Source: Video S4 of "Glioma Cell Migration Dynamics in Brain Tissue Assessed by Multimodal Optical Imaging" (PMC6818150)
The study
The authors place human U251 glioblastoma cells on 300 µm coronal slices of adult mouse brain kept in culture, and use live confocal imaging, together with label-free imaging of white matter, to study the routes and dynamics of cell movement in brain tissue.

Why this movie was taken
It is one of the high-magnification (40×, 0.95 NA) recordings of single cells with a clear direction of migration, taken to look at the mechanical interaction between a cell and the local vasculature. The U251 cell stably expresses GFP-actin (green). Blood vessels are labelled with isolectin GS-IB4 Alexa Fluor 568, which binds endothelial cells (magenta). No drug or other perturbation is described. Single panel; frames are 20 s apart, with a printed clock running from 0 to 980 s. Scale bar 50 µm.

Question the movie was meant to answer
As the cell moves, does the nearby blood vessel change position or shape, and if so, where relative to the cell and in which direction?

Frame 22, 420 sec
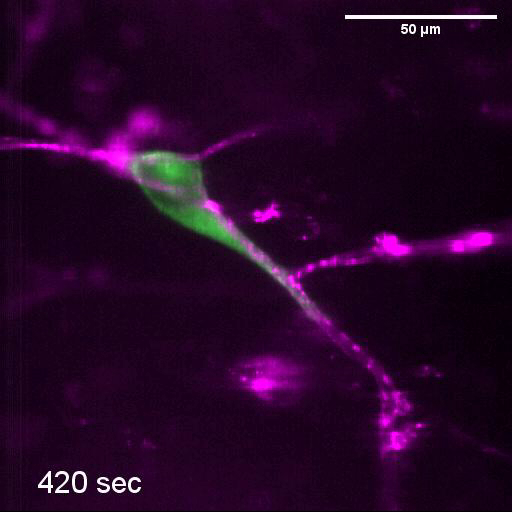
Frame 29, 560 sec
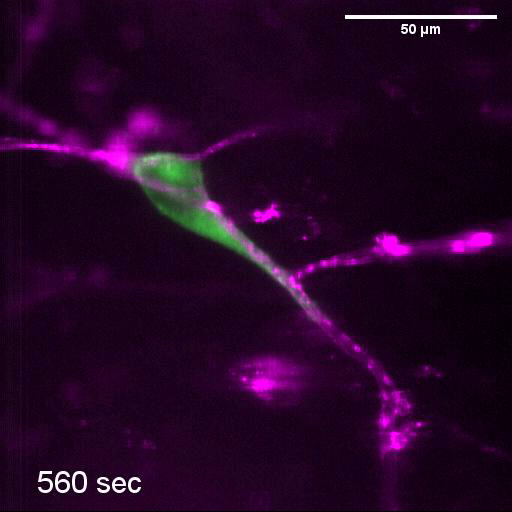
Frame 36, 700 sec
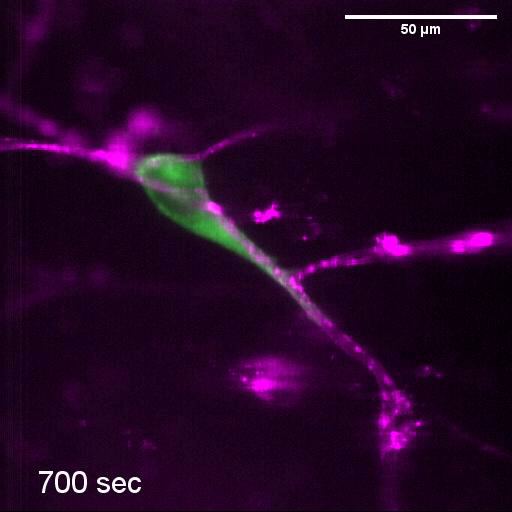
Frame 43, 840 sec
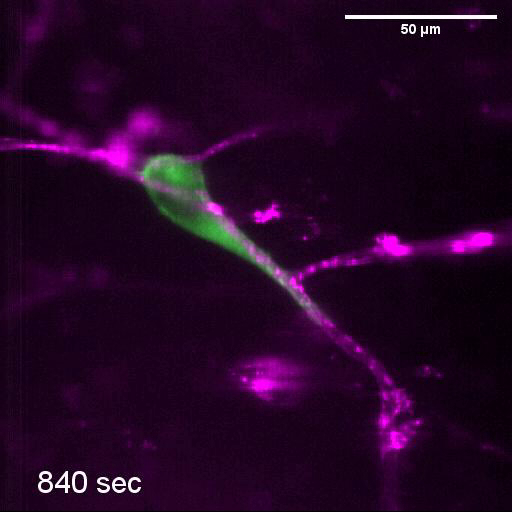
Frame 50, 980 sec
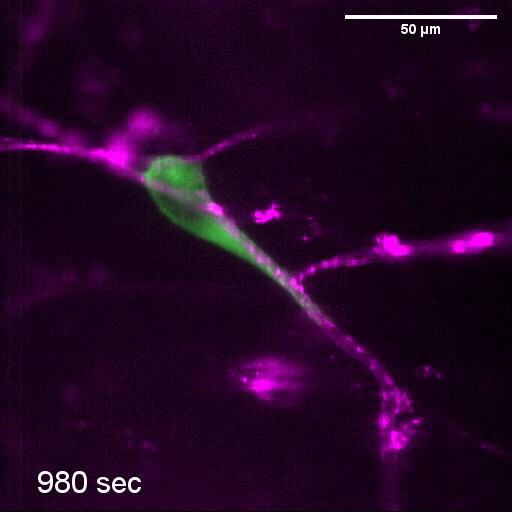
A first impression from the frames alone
Rear release leaves the vessel movement ahead almost unchanged. Seen in the tracked intervals: the rear margin speeds up from about 1 to 1.5-2 µm per 140 s between 560 and 840 s, narrows to a point, and the junction behind slips back slightly. The front spot and far end meanwhile continue at a similar few tenths of a micron per interval. Established: in slow, overdamped motion, traction forces on one cell must nearly balance, so losing rear anchorage should lower the front pull unless other anchors take the load. Inference: mid-soma or upper-vessel contacts replace the rear anchor, the tissue is creeping viscoelastically under earlier load, or the far-end pull is independent of this cell.

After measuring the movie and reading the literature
Rear corner retracts; vessel ahead responds unevenly
In one glioma cell, part of the rear margin drew in faster and the vessel behind it slipped back about 0.4 µm, while the vessel ahead did not respond as one: one spot kept its speed, a bead near the tip sped up, and most of the far end went on slowing down.

The claim was that a glioma cell releases its rear and the vessel ahead hardly notices. The decisive tests, a second clean release with a moving front, ablation, or an adhesion marker, are not available. This is one event in one cell.

What is seen: from about 540 s the central and lower rear margin retract faster (5 of 7 lines), the upper two do not, and the mean only returns to its starting rate. The rear is drawn to a point but still tapers to the vessel at the end. Behind it, 4 of 4 in-line vessel patches slip back, about 0.3-0.5 µm in all, mostly after 680 s; a blob off the line does not. The rear part of the observation holds, though "release" is too strong.

The vessel ahead does not behave as one. The soma-front spot roughly keeps its speed to 880 s. All 4 beads beyond the tip go faster at 560-680 s, but only 1 stays strongly raised while the rear is fastest, and another is fastest after the rear has slowed. Three far-end patches slow; the spike beside them accelerates. The slowing is part of a decay from the first frame, with no step at the rear event. So "almost unchanged" fits the front spot and fits the rest poorly.

The premise of a "front pull" also fails here. Front spot and near vessel move forward, away from the rear; the far end moves towards the cell, and they approach by 3.0 µm. The paper shows this very cell as its pushing example, with pushing in 2 of 8 cells. Its kymograph ends before the far end, so the opposite motion is not shown there.

Cause is untested. The far end may creep as Kelvin-Voigt tissue, as the group later modelled, or be moved by another lectin-labelled cell. Rear-front coupling is hinted at by one bead (r 0.89, p 0.001), but its neighbour shows none and 49 pairs were tested. The proposed replacement anchors cannot be tested. Displacement is not force, so the balance argument is neither broken nor confirmed.

The companion movie gives 0 of 1 usable repeats: its tail snaps in the last frame and its front had already stopped.

Known already: push ahead and relaxation behind, in the source paper; recoil on rear adhesion failure, in fibre matrices. Left over is two-sided shortening of the vessel ahead of one pushing cell. It is a modest lead.

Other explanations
1. Rear-front coupling. For: bead (341,333) against the +6 rear line r 0.89, p 0.001, with +3 and +9 lines p 0.036 and 0.019; bead (368,364) p 0.02-0.04. Against: the bead between them (354,346) shows none (r -0.01); 0 of 4 beads beyond the tip correlate with the centre line; 49 pairs tested, so the best p is at the edge after correction (0.05). About 0.2.
2. Viscoelastic creep of the far end under earlier load. For: speed decays from time 0, as in the Kelvin-Voigt model of PMC11082118. Against: the side spike accelerates; the source of load is unknown. About 0.45 for the far end, compatible with the best explanation.
3. Another agent at the far end (lectin-positive, GFP-negative cell, or vessel retraction after slicing). For: lobed body, spike retracting up to 3.5 µm and accelerating. Against: identity untested. About 0.4, compatible with 2.
4. Far-end slowing really is the predicted loss of front pull. For: 3 of 3 patches slow between 460-660 and 680-880 s. Against: decay began at time 0, same change at neighbouring windows, spike opposite. Far-end beads correlate with the slowing upper flank (r -0.82 and -0.88, p 0.01-0.02), which may be only two shared decays. About 0.15.
5. Mid-soma anchors take the load. No test possible. About 0.15.
6. Drift or codec artefact. Below 0.1 for directions; tilt out of plane and 8-px blocks limit single-bead rates.

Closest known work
PMC6818150 (opened, source): push ahead and trailing relaxation in this very cell. Left as new: far-end motion opposite to the push, and front-rear timing, in 1 cell.
PMC11082118 (opened, nearest other paper): 22 cells on vessels in the same assay, all but one pulling; plateauing displacement fitted by Kelvin-Voigt tissue. No test of front motion at rear release in the passages read.
PMC6414652 (opened, passages): trailing adhesion failure gives sudden matrix recoil and forward movement in fibre matrices, and cites retraction-induced movement. Resembles mmc4's last frame; here the change is graded and sub-micron.
PMC9395190 (abstract only): timing between force dipoles in 3D migration; no tissue vessel.

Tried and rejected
Withdrawn after the check: that only one rear corner speeds up (5 of 7 lines do), that the near vessel as a whole speeds up in step with it (sustained in 1 of 4 beads), and that the spike retracts steadily (it accelerates). Lagged rear/far-end correlations change sign with the rear line. A far-end step at 680 s was rejected. Poorly matched patches (395,398) and (465,445), r 0.84, were not used; both move faster towards the cell at 680-880 s (-0.41, -0.65), against slowing. Patch (315,308) is overlain by the process. The patch below the far end changes little, then reverses after 880 s. Early tracking runs gave no or partial output and were replaced.

